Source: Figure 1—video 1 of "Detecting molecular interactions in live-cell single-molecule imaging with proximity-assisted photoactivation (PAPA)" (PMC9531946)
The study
The authors label proteins in live human U2OS cells with Janelia Fluor (rhodamine-type) dyes, follow single molecules by fluorescence microscopy, and examine how the dyes behave under different colours of laser light.

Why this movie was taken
It is an early recording from the project. The cell is a heterozygous NPM1-Halo knock-in; NPM1 is a pentameric nucleolar protein. The HaloTag is labelled with two dyes: densely with JF549 (10 nM), to show nucleoli, and sparsely with JFX650 (50 pM), to track single molecules. One field is shown, with illumination alternating and printed on the frames: green frames, 561 nm, exciting JF549 (display range 0–20,000 camera counts); red frames, 639 nm, exciting JFX650 (0–5,000 counts). Imaging was at 8 ms per frame; the movie plays at real speed, showing every fifth frame (about 40 ms apart). Image 24 × 24 µm; no clock or scale bar described.

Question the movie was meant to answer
How do the JF549 and JFX650 signals behave over time as the illumination alternates between the two wavelengths?

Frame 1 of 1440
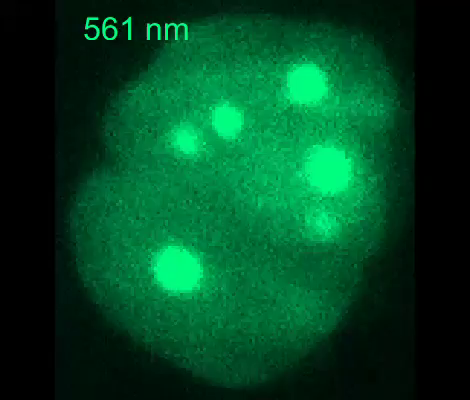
NPM1 is concentrated in the nucleoli of this U2OS nucleus, with a thinner pool spread through the nucleoplasm. From other work, NPM1 pentamers bind ribosomal RNA and arginine-rich proteins, and these many weak contacts help build the nucleolus's outer granular component, where ribosomal subunits are assembled [PMC4786410]. The body has no membrane, so NPM1 can exchange with the nucleoplasm. Because the knock-in is heterozygous, pentamers probably mix tagged and untagged subunits. Many could carry JF549, whereas JFX650, applied at a 200-fold lower dose, should be much rarer.

Under 561 nm, dense JF549 reports this bulk distribution: four compact, rounded nucleoli reach the top of the display range, two fainter ones probably lie partly out of focus, and the nucleoplasm glows diffusely against a nearly dark cytoplasm. The nucleus has an indented outline, and its nucleoli look intact, as expected of a living interphase cell. Clipping at the display limit would hide modest early dye loss in the brightest nucleoli, but not in the nucleoplasm.

The experiment will alternate 561 and 639 nm light to compare the dense JF549 population with single JFX650-labelled molecules, asking how long each dye keeps emitting and whether one illumination period affects what is seen in the next. This frame sets only the JF549 starting point; JFX650 is not yet being read.

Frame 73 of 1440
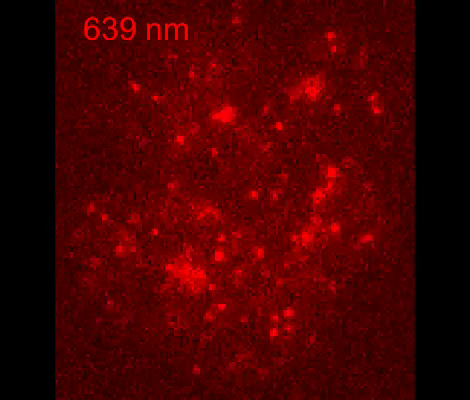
NPM1 almost certainly stays in place while its JFX650 labels stop emitting under 639 nm light. JFX650 signal first saturates the nucleus, then breaks up over roughly two seconds, leaving nucleolar patches that match the JF549 map, and finally scattered diffraction-limited spots, probably single molecules or small groups. Degradation or export is unlikely to clear the whole nucleus this fast, and the cytoplasm gains no matching signal.

The labels have either bleached permanently or entered a long-lived dark state, which rhodamine dyes are known to do under strong excitation; this decay alone cannot tell which. The remaining signal is still about two to three times stronger over nucleoli than in nucleoplasm, with the largest cluster at a large nucleolus, as expected where NPM1 is most concentrated. Nucleoplasmic spots change between samples, consistent with diffusion, blinking or bleaching.

Despite its low dose, JFX650 began too dense to resolve singly. JF549 nucleoli kept their positions before the switch, and the nucleoplasmic signal dimmed by about a tenth in that first second. The next 561 nm period will test whether dark JFX650 can recover.

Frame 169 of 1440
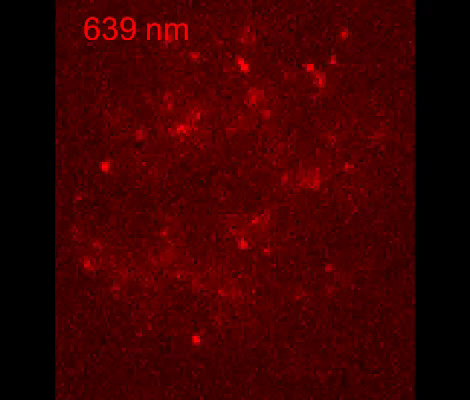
Some JFX650 labels had gone dark without being destroyed, and NPM1 carrying them became visible again after 561 nm light. Under 639 nm, emitters fell over about 2.5 s to a handful; in the first sample after the 561 nm period, many spots and a faint nuclear haze returned. JF549 showed the same nucleoli in place, supporting label loss rather than NPM1 leaving. Recovery is partial: total nuclear signal regains only about half its level at the start of this interval, so many labels are probably bleached or still dark.

The returning signal reaches throughout the nucleoplasm but is on average nearly twice as strong over the nucleoli, including the largest. That follows NPM1's own distribution, although a single frame with so few molecules is noisy and not every nucleolus shows it.

Possible causes are direct reactivation of JFX650 by 561 nm, spontaneous recovery while 639 nm was off, or fresh NPM1 diffusing into focus. A further possibility is that excited JF549 reactivates JFX650 beside it, which is plausible because pentamers could carry both dyes. One cycle cannot separate these; repetition would show whether recovery follows the 561 nm light.

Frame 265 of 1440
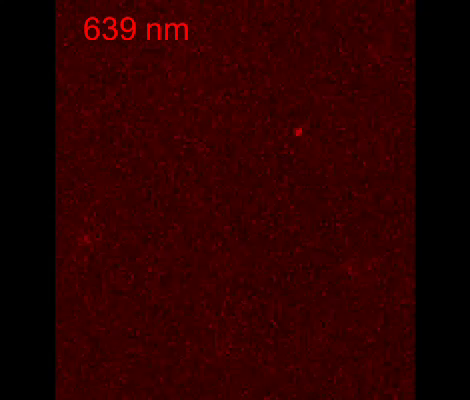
NPM1's reactivated JFX650 labels are going dark again under 639 nm light, one molecule at a time. The faint nuclear haze is largely gone within about 0.6 s. The discrete spots then thin from a few dozen to about ten and, by roughly 3.8 s, to one clear emitter. The survivors stay bright and compact while their number falls, as expected if single molecules switch off or bleach rather than all dimming together. This sparse phase is what single-molecule tracking needs, but it is brief.

The decline weakens one of my earlier explanations. If fresh NPM1 diffusing into focus had restored the signal, it should have kept replenishing spots here, yet it did not offset the loss. The late spot, in a new place, could be an arrival or a rare spontaneous recovery. Recovery during the 639 nm off period remains possible, as does reactivation by 561 nm light, directly or through neighbouring JF549. Dark and bleached labels still look alike; the next 561 nm period should reveal how many can return.

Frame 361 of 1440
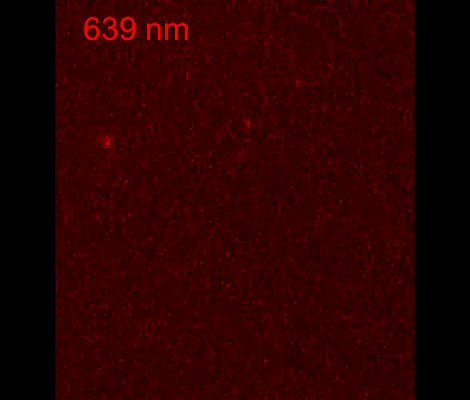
The second round repeats the first: JFX650 labels on NPM1 stay mostly dark under continued 639 nm light, then about twenty to thirty spots and a weak haze return after the 561 nm period, so the dark state is reversible and can be cycled. The reactivated labels go dark again quickly, falling to about half a dozen within roughly 0.6 s and to one or two by the end. The nuclear signal that returns is roughly half of last time's, probably because some labels bleach each cycle.

Timing now weakens spontaneous recovery. With 639 nm on, only a few emitters were visible at once, yet many reappeared after about 1 s with it off. Reactivation by 561 nm light fits better, either directly or through excited JF549 nearby; this movie cannot separate the two.

The returning signal is again strongest at or beside nucleoli, where NPM1 and JF549 are both dense. JF549 shows those nucleoli in place, so NPM1's organisation appears unaffected.

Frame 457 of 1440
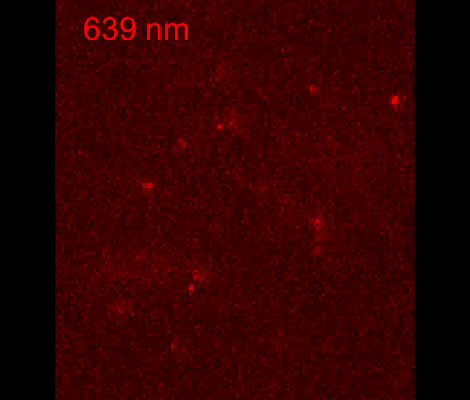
A third cycle gives the same result: NPM1's JFX650 labels stay dark under 639 nm light and become visible again after 561 nm light. For about 2.6 s under 639 nm, at most a few emitters show at once, and two samples show no clear one. The few that appear after an empty sample are probably rare spontaneous recoveries or labelled NPM1 entering focus. About a dozen spots and a faint haze then appear in the first sample after the roughly 1 s 561 nm period. This further favours light-driven reactivation over slow spontaneous recovery.

Several returning emitters overlie or border nucleoli, including small ones. That fits NPM1's enrichment there, but dense JF549 there leaves direct and JF549-assisted reactivation inseparable. Fewer spots than last time suggests continued bleaching of JFX650.

JF549 shows the nucleoli still in place, with one of the original four brightest now below the display limit. In the unclipped nucleoplasm, JF549 has lost about a third of its signal since the end of the first 561 nm period. It dims by about a tenth during each exposure and hardly at all under 639 nm, as expected if its own excitation bleaches it.

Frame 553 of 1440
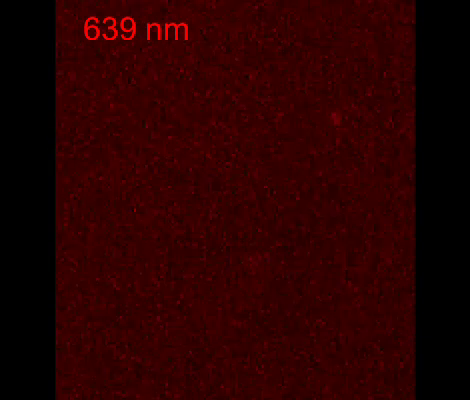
NPM1's reactivated JFX650 labels are nearly all dark again, and under continuous 639 nm light almost none come back. About a dozen emitters fall to four within roughly 0.6 s and one by 1.3 s, and the nuclear haze fades too. No clear spot appears in the next three samples, until one dim, blurred emitter shows at 3.8 s, probably a moving or slightly out-of-focus molecule that has recovered or drifted in.

This sharpens the case against spontaneous recovery. An emitter lasts only about half a second here, so if labels returned unaided fast enough to give a dozen in 1.3 s, roughly four or five should be visible at any moment, yet there are usually none. The remaining loophole is that 639 nm light itself may suppress recovery. Dark and bleached labels remain indistinguishable. JF549 was not sampled, so this interval says nothing new about the nucleoli.

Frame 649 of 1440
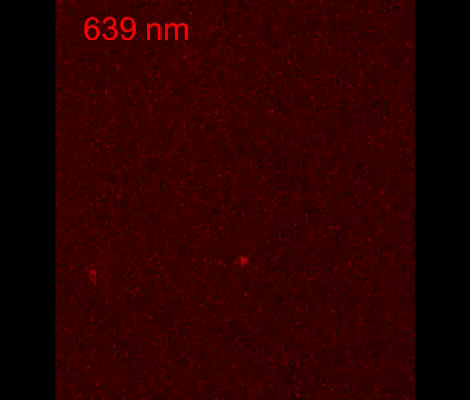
A fourth cycle shows that NPM1's JFX650 labels can still be reactivated, but fewer remain to return. No clear emitter is seen late in the 639 nm period, then about eight spots and a weak haze appear after 561 nm light. They drop to about four within 0.6 s and to two by the end. Peak counts have gone from a few dozen to about twenty, a dozen and now eight. Over these four returns the JFX650 signal falls by about 80%, while nucleoplasmic JF549 falls by only about 30%. Bleaching of JFX650 therefore probably explains more of the decline than loss of JF549-assisted reactivation.

Several returning emitters overlie or border nucleoli, which stay in place; others lie in the nucleoplasm. One emitter, in the nucleoplasm a few micrometres from the largest nucleolus, can be followed from the first moment after the switch to the end of the interval, about 1.9 s. It wanders over only about 2 µm, so it is very probably one slow NPM1 molecule, far less mobile than a freely diffusing pentamer would be. It probably binds something repeatedly, although nothing here shows what. Its long emission also means that my half-second lifetime does not fit every label.

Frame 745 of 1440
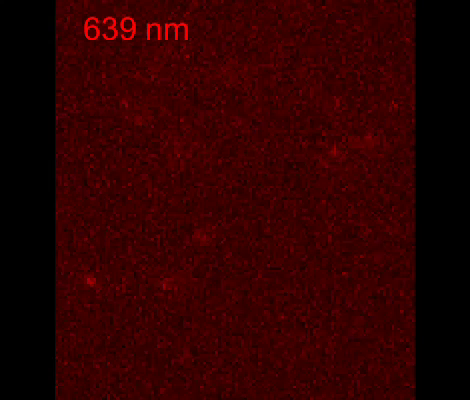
NPM1's JFX650 labels complete a fifth cycle: they fall dark under 639 nm light and some return after 561 nm light. Two emitters persist for about 1.3 s, then one, then none is clear. After the 561 nm period, about seven to ten mostly dim spots and a weak haze appear. This resembles the last peak of eight, so the steady decline I described may be levelling off, although the dim spots make the count uncertain.

The two persistent emitters are probably two individual slow NPM1 molecules. The one near the largest nucleolus keeps within a micrometre or two until it vanishes after about 3.2 s in all. The other, near the nuclear edge, can be followed for about 2.3 s while it wanders over a similarly small area. With so few others active, chance replacement by new molecules in the same places is unlikely. Such slow, restricted movement suggests repeated transient binding. Label lifetimes clearly vary widely.

Returning emitters border the largest nucleolus, overlie a smaller one, and scatter through the nucleoplasm. Many look dim and blurred, suggesting rapid diffusion or defocus. JF549 shows the nucleoli intact and in place, and it dims by about another tenth during this 561 nm period.

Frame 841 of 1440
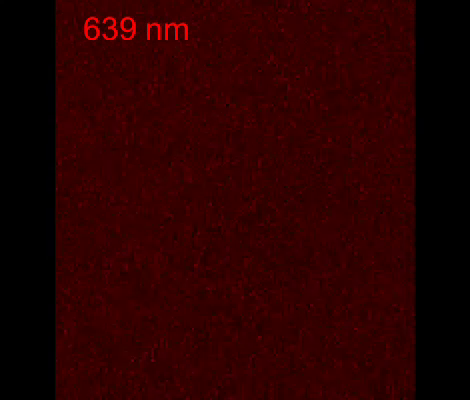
NPM1's JFX650 labels go completely dark under 639 nm light in this interval, with no sign of recovery while 561 nm light is absent. The dim emitters fall to three clear spots and a faint one within 0.6 s and to one by 1.3 s, as the nuclear haze fades. After about 1.6 s no clear emitter shows at all, and the nucleus stays empty for the remaining 2.2 s. Each cycle probably leaves fewer reactivatable labels, so this empty stretch is weaker evidence against spontaneous recovery than earlier ones.

The last emitter is a compact one that stays within about 0.7 µm for 0.6 s, at the position of one of the faint nucleoli in the JF549 map. This is probably a single NPM1 molecule held inside that nucleolus, by repeated binding or by crowding, until its label switches off or bleaches.

Most of the other spots last only one to three consecutive samples and then give way to spots elsewhere. They are probably molecules moving quickly, passing through focus or blinking, so the decay is not a purely one-way loss. Only the next 561 nm period can show how many labels are dark rather than bleached.

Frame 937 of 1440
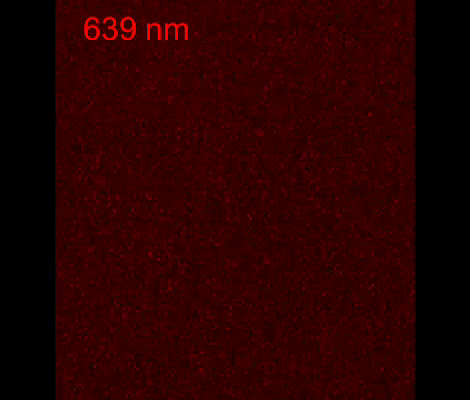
NPM1's JFX650 labels complete a sixth cycle, but only a handful can still be brought back. The nucleus stays empty under 639 nm, making a dark stretch of about 3 s before 561 nm light comes on. After the 561 nm period, four clear emitters, a blurred patch and perhaps a trace of haze appear. So recovery still follows 561 nm light, even from a depleted pool. Within about 0.6 s only one dim, blurred emitter remains. One more compact spot appears briefly at about 1.1 s, at the position of a bright nucleolus, and then nothing clear is seen.

This lower peak weakens my suggestion that the decline was levelling off; bleaching probably keeps removing labels.

One returning emitter overlies a nucleolus and another borders the largest; the rest are nucleoplasmic, too few to show any spatial preference. JF549 shows all six nucleoli in place, all now clearly below the display limit. With fewer active JF549 dyes, weaker JF549-assisted reactivation could contribute to the decline alongside JFX650 bleaching.

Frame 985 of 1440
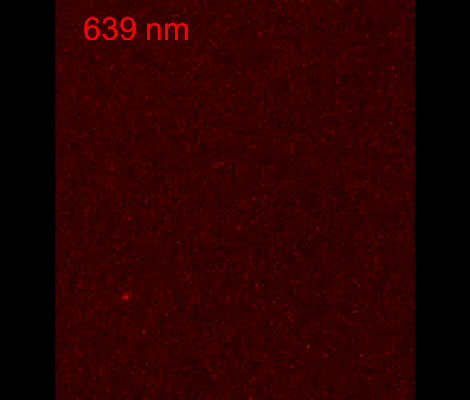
NPM1's JFX650 labels stay almost entirely dark under continued 639 nm light, and a single molecule becomes visible with no 561 nm light. The nucleus shows no clear emitter until about 0.8 s into this 1.9 s interval, when a spot appears in the nucleoplasm. Over the next 1.1 s a chain of closely spaced spots and blurred patches leads about 4–5 µm across the nucleoplasm to a compact spot at the end. No other clear emitter is present, so this is probably one NPM1 molecule, dimming or blinking briefly along the way.

Its motion changes as it goes. Early on it moves as much as 2 µm in about 0.1 s, as a freely diffusing protein could, and it often looks blurred. The last two clear detections lie only about 0.3 µm apart after roughly 0.4 s, suggesting it has slowed, perhaps by transient binding.

The label either recovered spontaneously or the molecule moved into focus. Such events occur, but one emitter is far fewer than the groups seen after 561 nm light, though the depleted pool weakens that comparison. The molecule's path lies outside the nucleoli of the last JF549 map, so nucleolar retention does not explain the slowing.

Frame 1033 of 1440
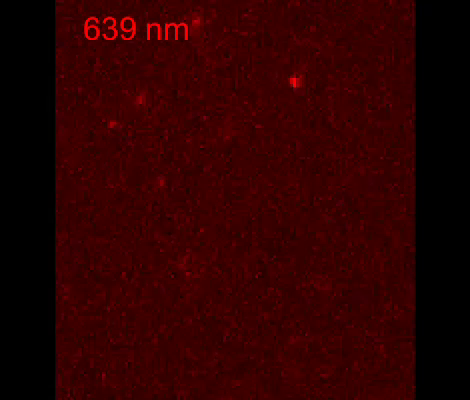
NPM1's JFX650 labels complete a seventh cycle: five clear emitters become visible after 561 nm light. The lone emitter from the previous interval is gone within 0.3 s, and two samples under 639 nm show no clear spot. The labels therefore looked spent although some were only dark. This answers my caveat about the depleted pool: the preceding 639 nm stretch, over 2 s long, showed at most one emitter at a time, whereas five appear within 1.3 s across the 561 nm period.

The brightest emitter overlies a nucleolus, and weak blurred signal sits at the largest one and beside a smaller one, probably mobile or out-of-focus NPM1. The other clear spots are nucleoplasmic, several near the nuclear edge, so reactivation does not require dense nucleolar JF549, though JF549 is present in the nucleoplasm too.

Five is close to the previous four, so no further loss can be inferred from such small counts. JF549 shows all six nucleoli still in place.

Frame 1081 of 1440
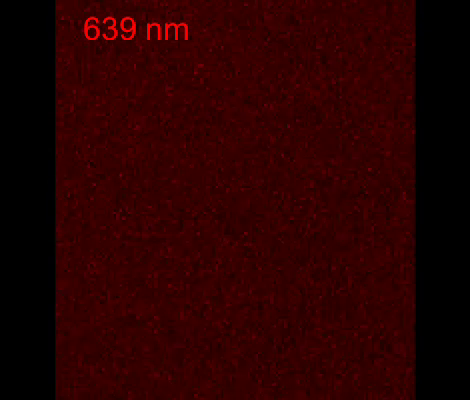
NPM1's JFX650 labels go completely dark again under 639 nm light, within about 1.1 s. The five clear emitters give way to about three compact ones at 0.3 s. By 0.6 s there is one bright spot and weak remnants. A last compact spot shows at about 1.1 s, and then the nucleus stays empty for the remaining 0.8 s. This matches the earlier cycles: the small reactivated group is used up quickly and is not replenished while 561 nm light is absent.

One weak signal stays over or beside a small nucleolus for close to 1 s, wandering by little more than a micrometre. It is probably a single NPM1 molecule held there by transient binding until its label fades. The bright spot at 0.6 s has no counterpart nearby just before, so it may be an NPM1 molecule that moved into focus, slowed down or blinked back on. The last compact spot lies about 2 µm from it and is probably the same molecule, moving on through the nucleoplasm.

With so few labels left, an empty second says little against spontaneous recovery.

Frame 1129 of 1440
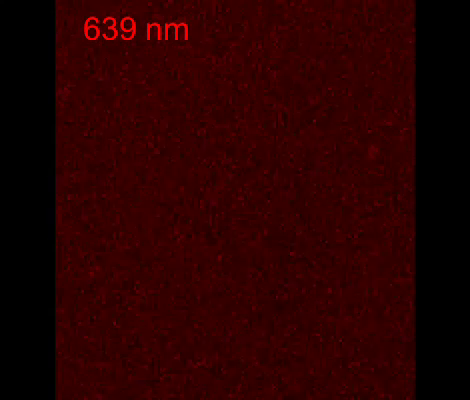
At least two NPM1 molecules become visible under 639 nm light with no 561 nm light. The nucleus has no clear emitter at first, extending the dark stretch to about 1.3 s. At about 0.5 s a compact spot flashes near the nuclear margin, together with a dim one in mid-nucleus. By the next detection the marginal spot is gone and the mid-nuclear one is brighter; the two lie about 12 µm apart, too far for one molecule to cover in 0.1 s.

The mid-nuclear spot then leads a chain of detections lasting about 1.2 s, drifting some 6 µm through the nucleoplasm before it fades. It is probably one NPM1 molecule. Its steps vary from under 1 µm to about 3 µm within a tenth of a second, as if free diffusion alternated with slower, perhaps bound, periods. The long apparent steps between coarse samples are bridged by intermediate positions, which favours one molecule over two.

At the end only a faint, blurred patch remains well away from the last spot, too weak to call a molecule. The labels either recovered spontaneously or moved into focus. Spent-looking labels can therefore still emit, but as isolated molecules rather than as the group seen after 561 nm light.

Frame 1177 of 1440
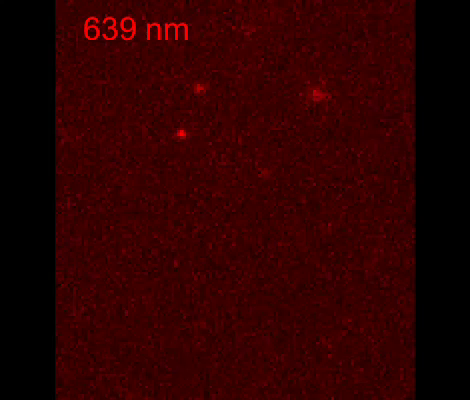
NPM1's JFX650 labels complete an eighth cycle: three clear emitters and one faint one become visible after 561 nm light. Before it, the nucleus is almost empty under 639 nm, apart from one brief spot at the position of a faint nucleolus about 0.2 s before the 561 nm light comes on. The group then appears at once, in the first sample after that light. The later part of the previous 639 nm period showed one or at most two spots at a time, so the contrast between isolated reappearances and a light-linked group still holds, though the numbers are small. Three or four is close to the last two peaks, so further bleaching of JFX650 cannot be judged.

The brightest, most compact emitter overlies a faint nucleolus, probably slow NPM1 held there. A broader one lies at the rim of a bright nucleolus and may be moving or out of focus. The other two are nucleoplasmic. JF549 shows all six nucleoli in place, and it dims by about a tenth during this 561 nm period, as in earlier ones.

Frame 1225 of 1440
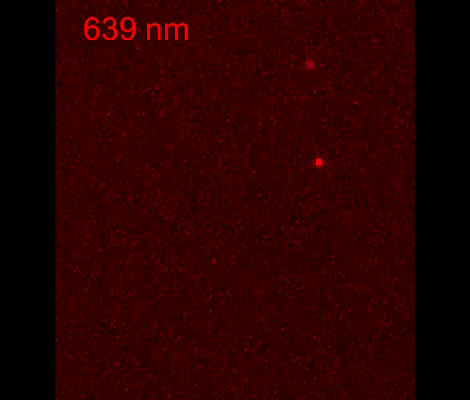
NPM1 molecules are held at three nucleoli in this interval, and their JFX650 labels keep emitting, with gaps, under 639 nm light alone. The emitter over the faint nucleolus stays within roughly 1 µm for about 1 s before vanishing. This is probably one NPM1 molecule moving inside the nucleolus while repeated binding holds it there.

A second molecule stays at the rim of a bright nucleolus. The broad signal seen there at the switch shifts along that nucleolus, disappears for about 0.6 s, then shows as a compact spot within a few tenths of a micrometre of where it was lost, where it remains at the end. The same molecule probably blinked or left focus briefly.

A third spot appears about 1 s after the switch inside another bright nucleolus, fades for about 0.5 s with only dim traces, and is bright again at the end about half a micrometre away. Again one slow NPM1 molecule is likely, either recovered without 561 nm light or newly in focus.

The late spots are therefore better read as molecules lingering in nucleoli than as a fresh return from the nucleoplasm. The nucleoli are placed from the preceding JF549 image, and they have hardly moved throughout.

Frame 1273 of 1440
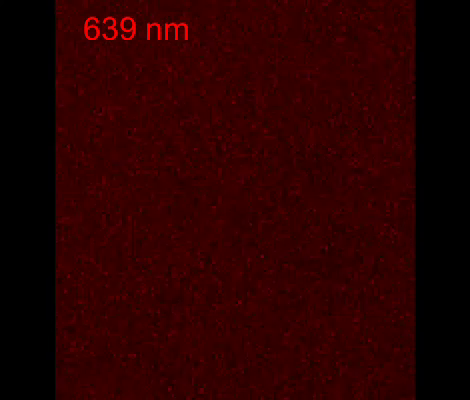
NPM1's last JFX650 emitters go dark under 639 nm light within about 1.1 s, leaving no clear spot afterwards. The spot at the rim of one bright nucleolus is gone by about 0.3 s. The brighter one shifts about 0.6 µm before vanishing by 0.5 s, but it never leaves the nucleolus it lies over. In all it has been followed there for about 1.3 s within about a micrometre. It is probably one NPM1 molecule that moves inside the nucleolus while being retained there, as a body built from many weak contacts would allow.

A faint, blurred patch appears in the nucleoplasm by 0.3 s and can be followed to about 1.1 s, with apparent steps of about 1.3 and then 0.7 µm between coarse samples. This is probably one NPM1 molecule diffusing above or below focus. Steps that size imply only about 0.2 µm of movement during an 8 ms exposure, so defocus explains the blur better than the fast motion I offered for similar patches. Its label either recovered spontaneously or drifted within range, and its loss could be darkening, bleaching or drifting away.

This is another solitary return without 561 nm light.

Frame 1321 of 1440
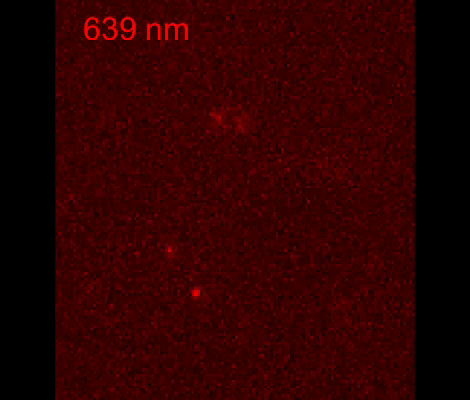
NPM1's JFX650 labels complete a ninth cycle, with two compact emitters and two blurred patches becoming visible after 561 nm light. Under 639 nm the nucleus first stays empty, making a dark stretch of about 1.7 s. The group then appears in the first sample after 561 nm light, so a small reactivatable pool survives. Four is close to recent peaks and shows no further measurable loss.

All four signals lie at or near nucleoli. One compact spot overlies the edge of the largest nucleolus and the brighter one sits just outside it, probably slow NPM1, while the blurred patches flank a smaller nucleolus and may be mobile or defocused. A trace of haze may also overlie a bright nucleolus. This fits NPM1's enrichment there, but four signals cannot separate it from reactivation assisted by dense JF549.

JF549 shows all six nucleoli in place. It again dims by about a tenth during the 561 nm period.

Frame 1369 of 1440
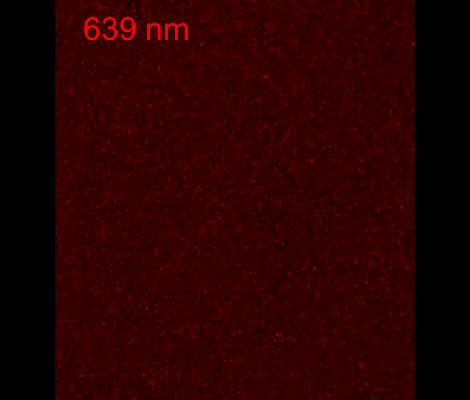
NPM1's ninth reactivated group goes dark under 639 nm light within about 1.4 s, with no clear emitter afterwards. By 0.3 s only two of the four signals remain. The one at the largest nucleolus lies about 0.6 µm from the dimmer earlier spot, so that molecule is the likelier match; the brighter one has probably switched off, bleached or left focus. This emitter too is gone by 0.6 s.

The smaller nucleolus appears to release an NPM1 molecule. One signal stays within about half a micrometre at its edge for 0.6 s, sharpening and then blurring again. It then reappears in nearly every successive sample at and just outside the nucleolus, and is last seen as a bright, compact spot about 1.6–2 µm away at 1.3 s. The chain is close to unbroken and nothing else nearby is emitting, so this is probably one molecule held loosely at the nucleolus and then leaving it. A second label switching on nearby cannot be excluded. Its changing sharpness while it hardly moves favours defocus over rapid diffusion as the cause of the blur.

Such a departure fits the exchange between nucleolus and nucleoplasm expected of NPM1.

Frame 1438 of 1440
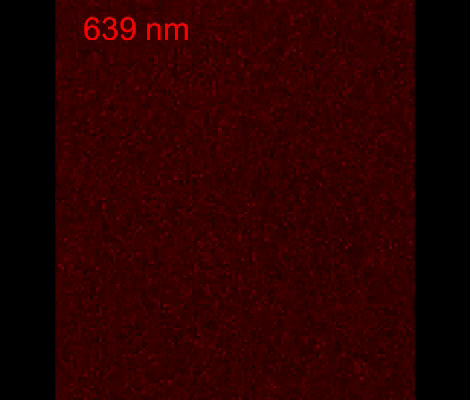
NPM1's JFX650 labels stay dark under continued 639 nm light to the end of the recording. No sample over these 2.8 s shows a clear emitter, only noise-level specks, making a dark stretch of about 3.3 s, slightly the longest in the movie. Emitters lasting less than about 0.1 s could have been missed.

Unaided recovery or arrival of NPM1 into focus is therefore rare here, although the depleted pool limits how much this silence proves. The stronger evidence is the nine repeated returns after 561 nm light, which show that part of the JFX650 loss is a reversible dark state. The shrinking peaks suggest that bleaching removes most labels over time. This cell cannot show whether 561 nm light acts on JFX650 directly or through nearby excited JF549; a cell without JF549 would test it. In other work, green light reactivates dark JFX650 mainly when a JF549-type dye is close by [PMC11723585], which favours the indirect route.

With no further 561 nm period, the last labels could be dark or bleached. NPM1 itself has probably not left, since JF549 last showed the nucleoli in place.

